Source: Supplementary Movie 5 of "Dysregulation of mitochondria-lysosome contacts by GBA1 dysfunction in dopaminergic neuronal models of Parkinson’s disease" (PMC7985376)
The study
The authors grow midbrain dopaminergic neurons from human induced pluripotent stem cells, from healthy controls and from Parkinson's disease patients with GBA1 mutations, and film how mitochondria and lysosomes behave relative to each other in living cells.

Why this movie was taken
It is part of the basic description of healthy neurons, in a set covering the soma, dendrites and axons. This one shows part of a dendrite of a wild-type, untreated neuron. Mitochondria are red (Mito-RFP) and lysosomes are green (Lyso-GFP). Single panel, live confocal time-lapse, stated interval 2 s, played at 5 frames/s (10x speed). The printed clock runs from 00:00 to 01:04, read as min:s. Scale bar 500 nm. The white arrow was added by the authors to point out the site they followed; it is drawn as an outline in the first frame and filled in the last, and the movie description does not explain the difference.

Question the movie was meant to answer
How do mitochondria and lysosomes in a dendrite move and position themselves relative to each other over time?

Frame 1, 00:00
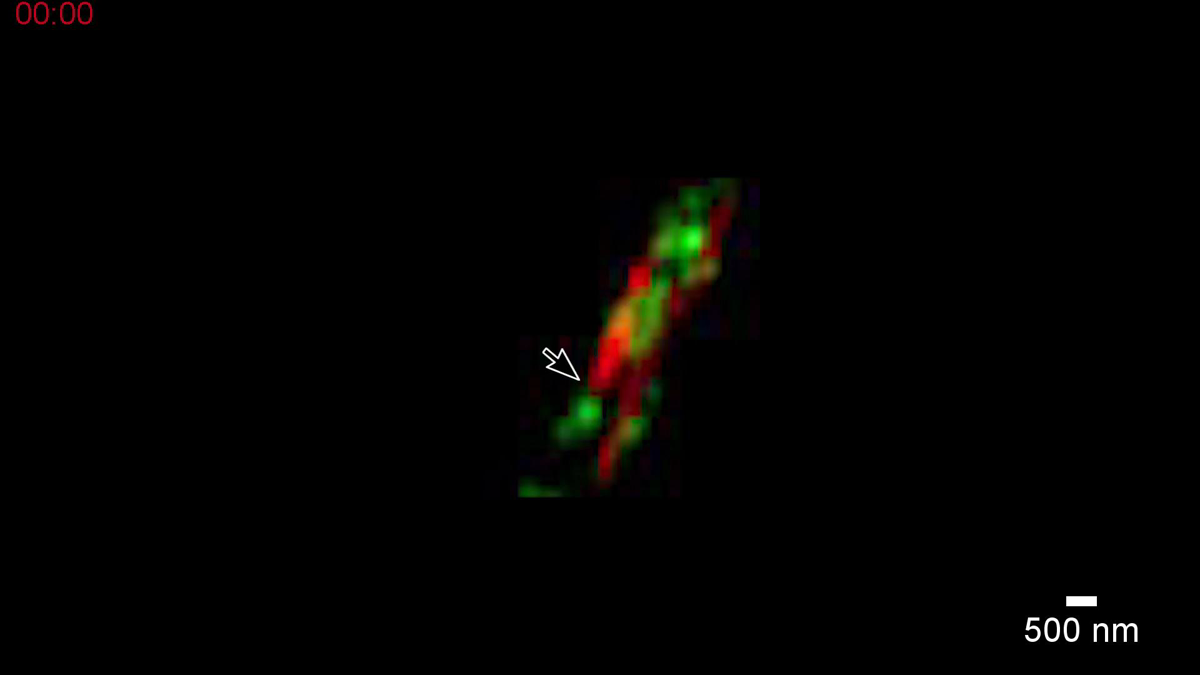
This is a short stretch of dendrite, about 6 µm long and roughly 1 µm across, from a healthy human dopaminergic neuron, with mitochondria marked by Mito-RFP and lysosomes by Lyso-GFP. Mitochondria supply ATP and buffer calcium locally, while lysosomes degrade worn-out material and store calcium, lipids and amino acids. In other cells, motors carry both along microtubules, and dendritic microtubules run in mixed directions, so traffic can go either way. The two organelles can also tether at contact sites, where Rab7 on the lysosome, bound to GTP, holds them together and TBC1D15, recruited by mitochondrial Fis1, triggers release. The movie asks whether such pairs form, persist or separate here.

At the start, the organelles are crowded and aligned with the dendrite. A mitochondrion about 2 µm long lies along one side, a second, dimmer chain runs beside it, and lysosomes of about half a micron sit among them. At the arrow, the mitochondrion's tip faces a bright lysosome, with little or no resolvable gap but no clear overlap, so they are neighbours, not yet a demonstrated contact. Farther along, the two markers overlap on the same mitochondrion; this could be contact, stacking within the dendrite's depth, or mitochondrial material inside a lysosome, and confocal resolution cannot separate these. Only movement over time can show whether any pair is linked.

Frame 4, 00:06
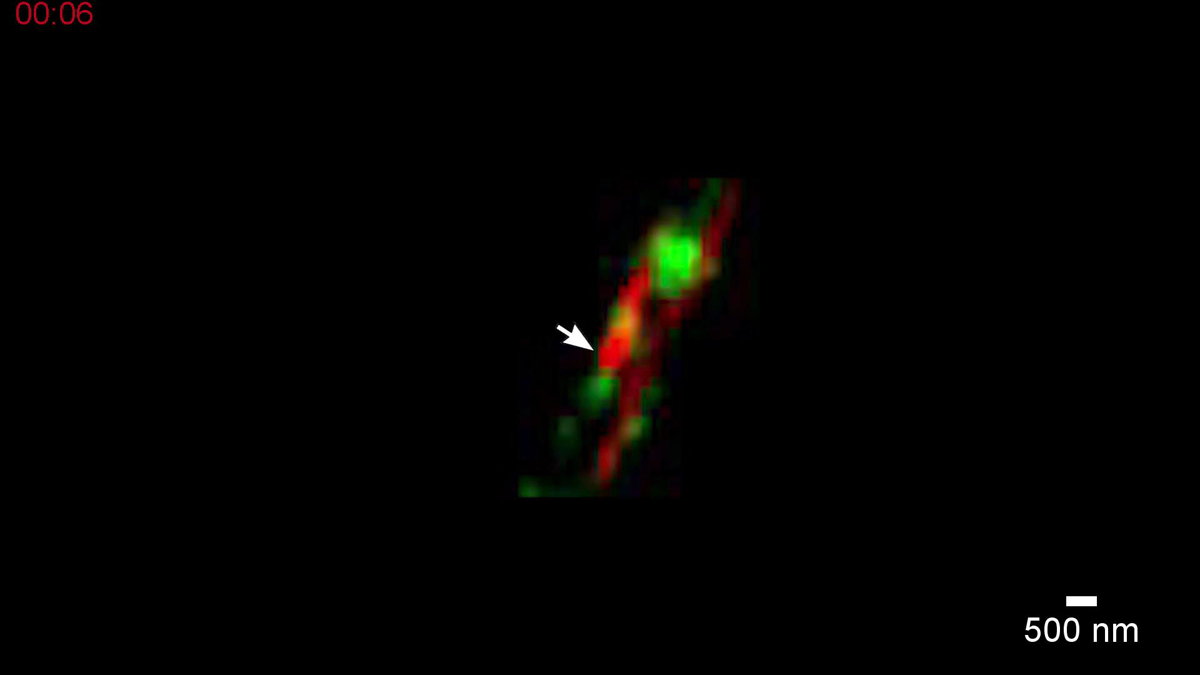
The marked lysosome and the mitochondrial tip have moved along the dendrite in the same direction and now meet, with a thin band of mixed signal between them. The lysosome travels about 0.5 µm and the tip only about 0.3 µm, so the lysosome closes on the tip rather than being carried at a fixed spacing. The arrow changes from outline to filled here; in the companion soma movie the authors use an outline before and after contact and a filled arrow during it, so they probably count contact from this moment. The dimmer lysosome that adjoined the marked one stays behind, and the parallel mitochondrial chain does not move, so this is not drift of the whole dendrite. A tether pulling both could produce such a shift, but a lysosome following the tip independently would look the same. The mitochondrion's far end has not clearly moved, so its near tip has probably retracted rather than the whole organelle travelling. The opening picture is repeated unchanged until 00:04, so the move may have taken anything from about 2 to 6 s and its speed cannot be compared with motor-driven runs.

Farther along, lysosomal signal has gathered into a compact body nearly 1 µm wide against the mitochondrion's other end, while the elongated signal beside the mitochondrion has largely gone. Lysosomes probably clustered there, though fusion or movement in depth is possible.

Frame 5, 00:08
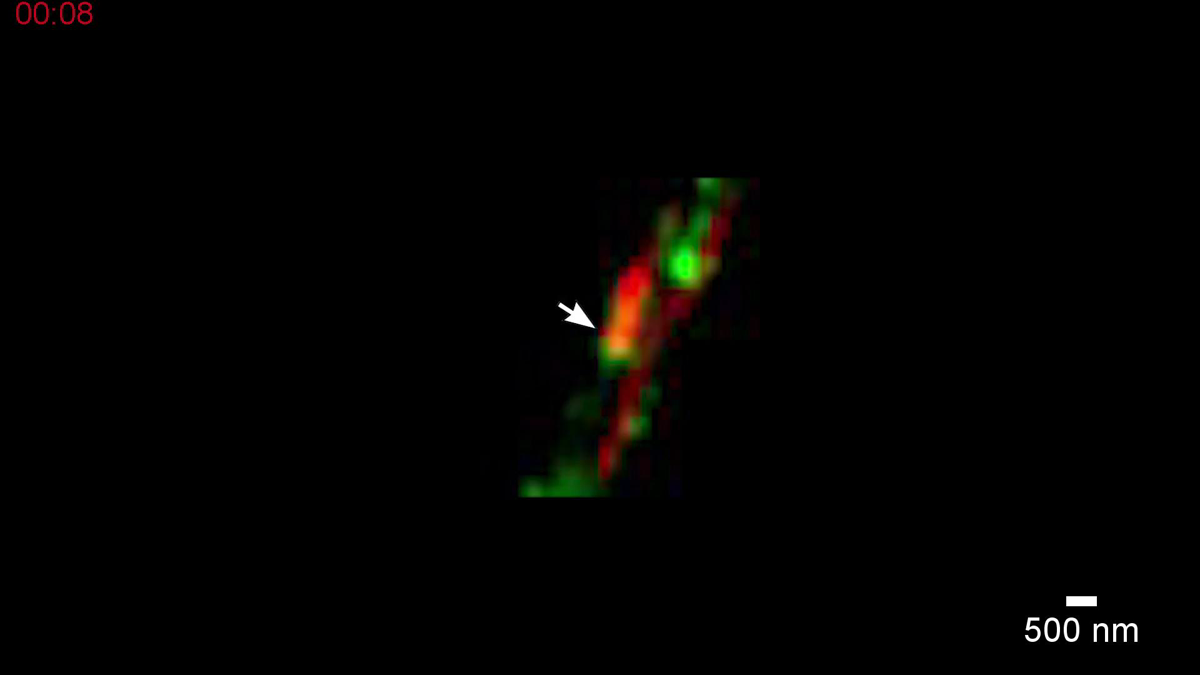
The marked pair continues along the dendrite in the same direction and becomes more closely associated. The mitochondrial tip retreats another 0.3-0.4 µm in 2 s, while the lysosome moves about 0.6 µm and ends up capping and partly overlapping the tip. Because the lysosome covers more distance than the tip, this is not simple towing at a fixed spacing; it probably slid onto the mitochondrion under its own motor, at about 0.3 µm/s, within the range of slow motor-driven transport. The mitochondrion's far end stays put, so the organelle becomes shorter and thicker, which favours retraction or tilting in depth over whole-organelle travel. Mixed signal now fills its near half, but only part of it belongs to the marked lysosome: a dimmer lysosome already lay over the mitochondrion at 00:06 and is still there, about 0.5 µm from the tip. The broad overlap is therefore weak evidence for a wide contact. The parallel chain again stays still.

At the far end, the large lysosomal body resolves into a bright spot of about half a micron with separate dimmer, elongated lysosomes beside it. That supports transient clustering over fusion. More lysosomal signal appears at the opposite end of the segment, probably arriving from outside it.

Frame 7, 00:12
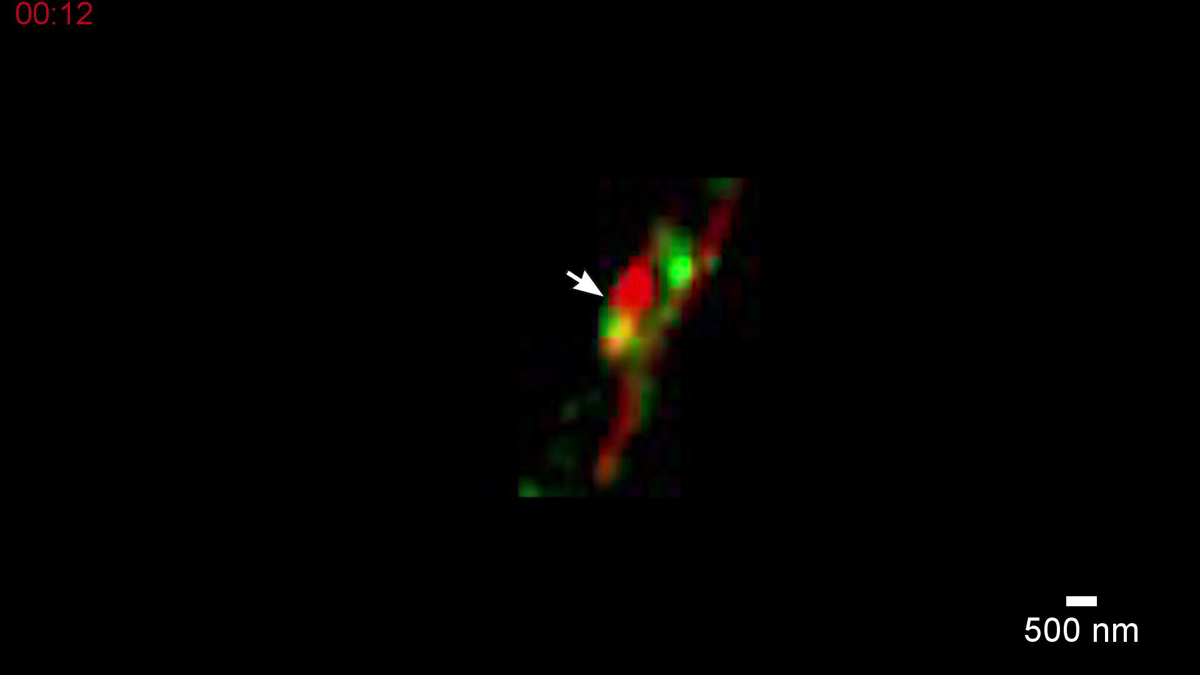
The mitochondrial tip has paused, while two lysosomes over the mitochondrion's near end gather into one body. The tip stays within about 0.1 µm of its 00:08 position. At 00:10 the marked lysosome at the tip and a dimmer one about 0.5 µm farther along the mitochondrion are still distinct; by 00:12 a single, brighter body lies midway between them with about the same total signal. They probably moved together, each by about 0.25 µm, and could be packed, tethered or fused. In other cells, lysosomes often tether to one another and separate again, and rarely fuse (PMC9437119). From here the marked lysosome can no longer be followed with certainty as one vesicle. Mixed signal still covers roughly the near 0.7 µm of the mitochondrion, leaving the rest as a rounded, nearly lysosome-free body. Staying together through both movement and pause favours a tether, though crowding could also hold them. In other cells, lysosomal contacts can mark fission sites; here the mitochondrial signal remains continuous, so no division is shown.

The large far-end lysosome barely moves, while dimmer lysosomes now stretch from it along the parallel chain toward the marked pair. The lysosomal signal at the opposite end has mostly faded, so those lysosomes probably left the segment or the focal plane.

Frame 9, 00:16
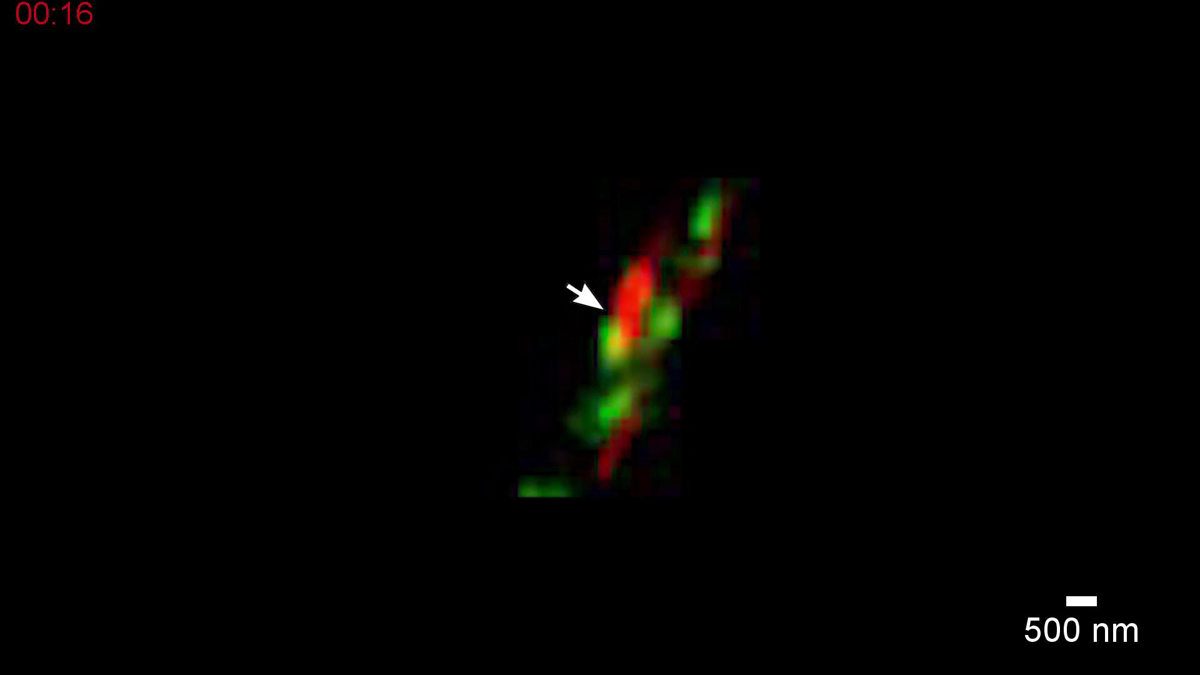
Lysosomes around the marked pair are now moving quickly while the pair itself holds. Between 00:14 and 00:16, a diffuse lysosome group near the opposite end appears to move about 1 µm inward along the mitochondrial chain. That is roughly 0.5 µm/s, a plausible motor-driven speed, although entry from another depth could look similar. The large far-end lysosome, still in place at 00:14, is gone from its site by 00:16. Bright lysosomes now lie nearly 1 µm away on either side, one of them beside the marked mitochondrion. Dim signal was already near both places, so the large lysosome's fate, including possible splitting, is unresolved.

The marked lysosome shifts only about 0.1-0.2 µm and stays on the mitochondrial flank. Mixed signal narrows to that side, so the mitochondrion probably looks longer because its tip is uncovered rather than because it grew. Persistence amid such traffic makes crowding alone a weaker explanation and modestly favours a tether, though a stalled lysosome would also stay.

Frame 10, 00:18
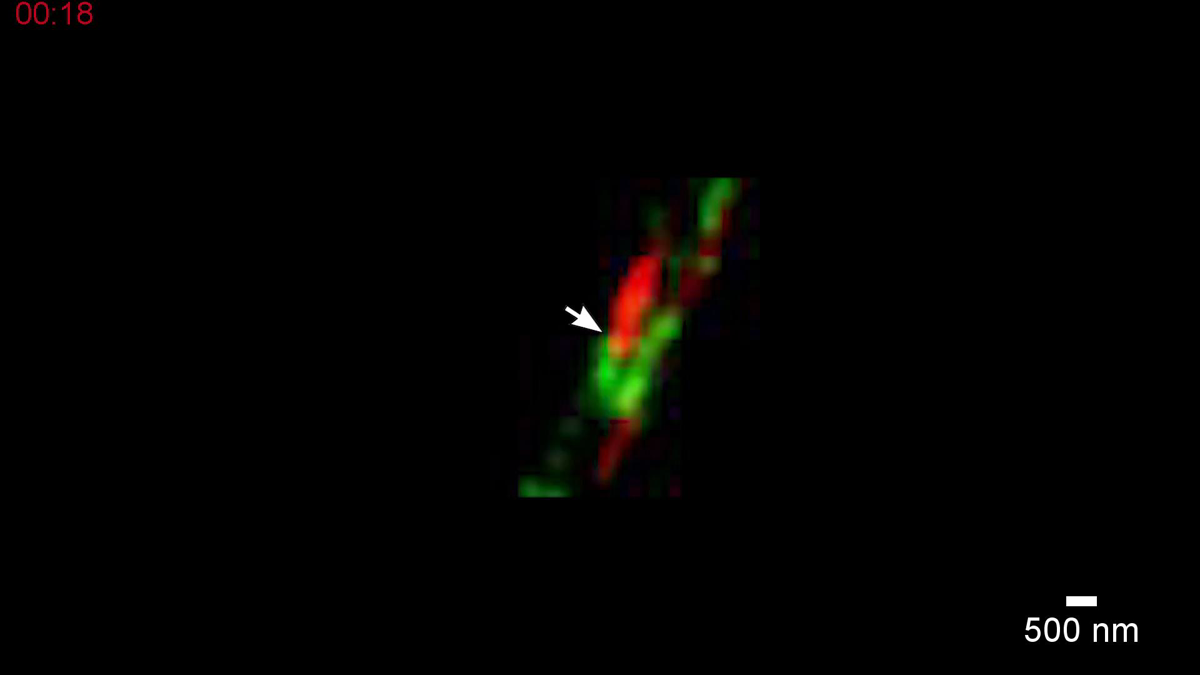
Lysosomes converge around the tip of the marked mitochondrion, and the marked pair loosens without visibly separating. The brightest lysosomal signal slides about 0.5 µm from the flank to just beyond the tip, reversing its earlier direction, while the group from the opposite end closes in by roughly 0.3-0.4 µm. Lysosomes now form a nearly continuous cup from that group to the body beside the mitochondrion. They probably remain separate vesicles packed below resolution, though tubulation or fusion could look similar, and marked and incoming lysosomes can no longer be told apart with confidence.

The mitochondrion hardly moves, and mixed signal shrinks to a small patch at its tip, so it was again uncovered rather than lengthened. This sliding argues against a rigid, fixed attachment and weakens the earlier case for a tether. A small, mobile or flexible contact at the tip remains possible, as does simple crowding, and no release is shown.

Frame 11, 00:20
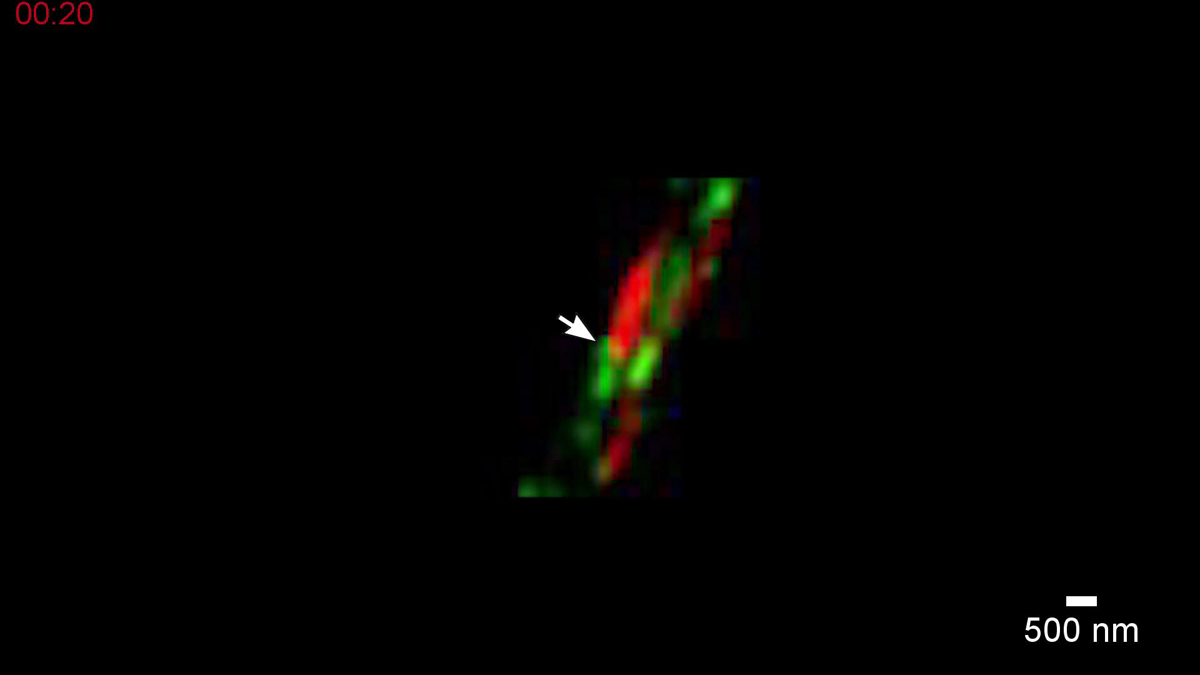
The lysosome cluster around the mitochondrial tip is loosening, but one lysosome stays beside the tip. The cup seen at 00:18 has opened into two separate bodies. A thin lysosome at the arrow keeps its place alongside and just beyond the tip, while the brighter signal now sits on the other side, 0.4-0.7 µm away depending on which part of the cup it came from. This separation favours transient packing of separate vesicles over lasting fusion, although a brief tubule that broke cannot be excluded. Diffuse lysosomal signal has also spread about 1 µm along the gap between the two mitochondria, probably from the cup's upper arm moving away, though arrival from another depth is possible.

The mitochondrion barely moves and keeps a small patch of mixed signal at its tip. Persistence there while neighbours disperse modestly favours a small, local contact over crowding, but 2 s cannot exclude a stalled lysosome. The cleared cup base uncovers more of the parallel mitochondrial chain, as expected if lysosomes had been passing over it.

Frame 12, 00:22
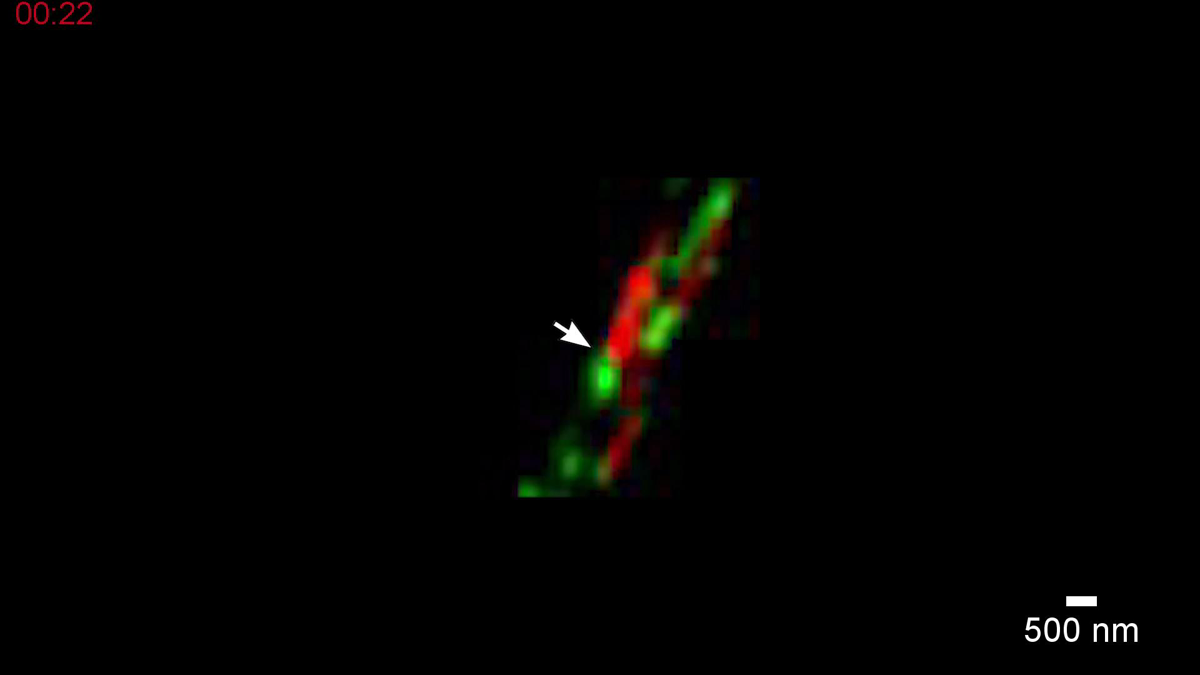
The marked lysosome stays at the mitochondrial tip while its neighbours travel away in both directions. Its signal draws into a brighter, rounder body but shifts only about 0.1-0.2 µm. The bright lysosome on the other side slides about 0.7 µm along the mitochondrion's flank, toward its far end, while a dim lysosome beyond the tip moves roughly 0.6 µm the opposite way. At about 0.3 µm/s, both are plausibly motor-driven, and opposite directions fit the mixed microtubule polarity known in dendrites, although one lysosome could be replacing another in focus. The diffuse signal between the mitochondria has gone, and a streak about 1.5 µm long now reaches the far end of the segment, either lysosomes in a row or a tubule.

With the neighbour gone, mixed signal at the tip thins to a faint edge, so some of the earlier patch was probably overlap with that neighbour. Staying put as crowding eases modestly favours a small edge contact, but a stalled lysosome still fits.

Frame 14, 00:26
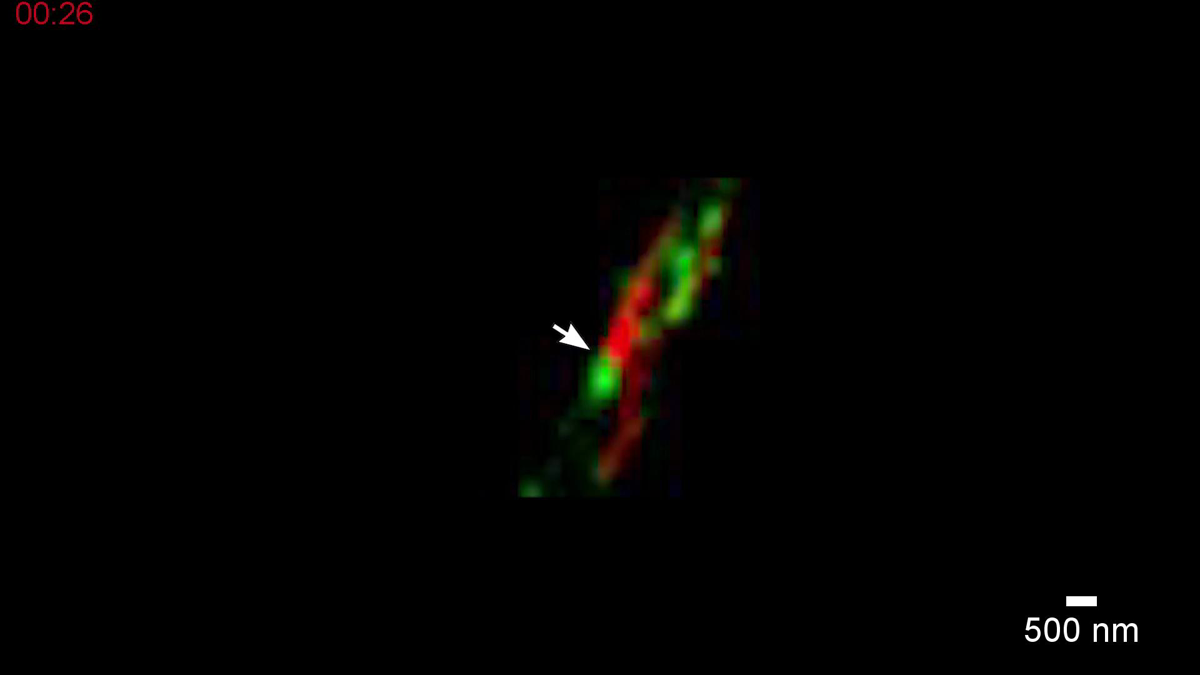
The marked lysosome stays docked at the mitochondrial tip while the bright neighbour moves on. The lysosome shifts by less than about 0.1 µm and keeps a narrow mixed edge with the tip, so it has held this position for about 6 s. That strengthens persistent proximity and makes crowding a weaker explanation, but with both organelles still, a tether cannot be told from a lysosome stalled independently.

The neighbour advances another 0.5-0.7 µm toward the far end, mostly by 00:24, then pauses beside lysosomes already there: a run followed by a stop, as motor-driven cargo often shows in other neurons. The far-end streak has broken into distinct bodies, favouring a row of vesicles over a stable tubule. The dim lysosome beyond the tip has faded, probably leaving focus.

The mitochondrion's bright part shortens, while a thin, dim extension toward the far end becomes clearer. It may be stretching or tilting, or a separate mitochondrion may lie there; no division is shown.

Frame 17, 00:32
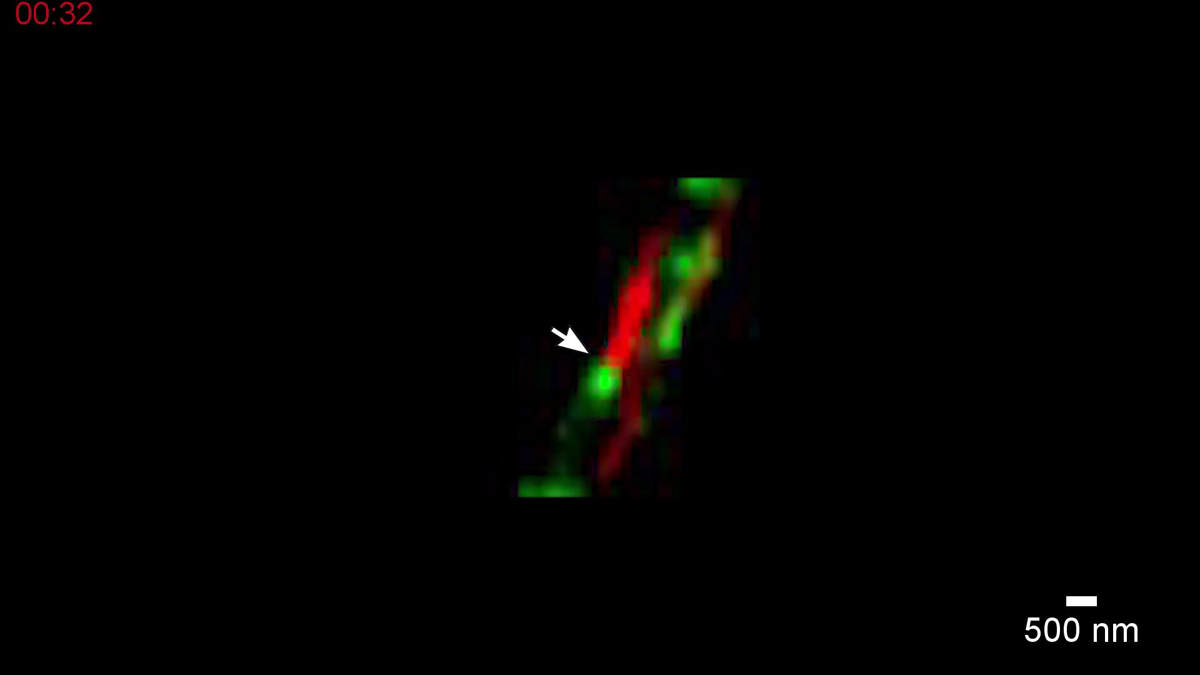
The marked lysosome stays docked at the mitochondrial tip, shifting less than about 0.1 µm, so the pair has now held together for roughly 12 s while traffic continues around it. Lysosomal signal overlaps the mitochondrion's near half at 00:28-00:30 and is gone by 00:32, leaving only the narrow mixed edge at the tip. The broader overlap was probably lysosomal signal passing above or below; the tip is where proximity persists. This favours a small, stable contact, but a stalled lysosome beside a resting mitochondrion still fits.

The neighbouring lysosomes, elongated together at 00:30, resolve into two bodies by 00:32: one stays, while the other lies about 0.5 µm back toward the marked pair. That suggests a reversal, as expected of cargo on mixed-polarity microtubules, although fission of one lysosome is possible. Lysosomal signal also builds up at both ends of the segment, probably from arrivals.

The mitochondrion now looks like one continuous rod with its thin extension, making a separate mitochondrion there less likely.

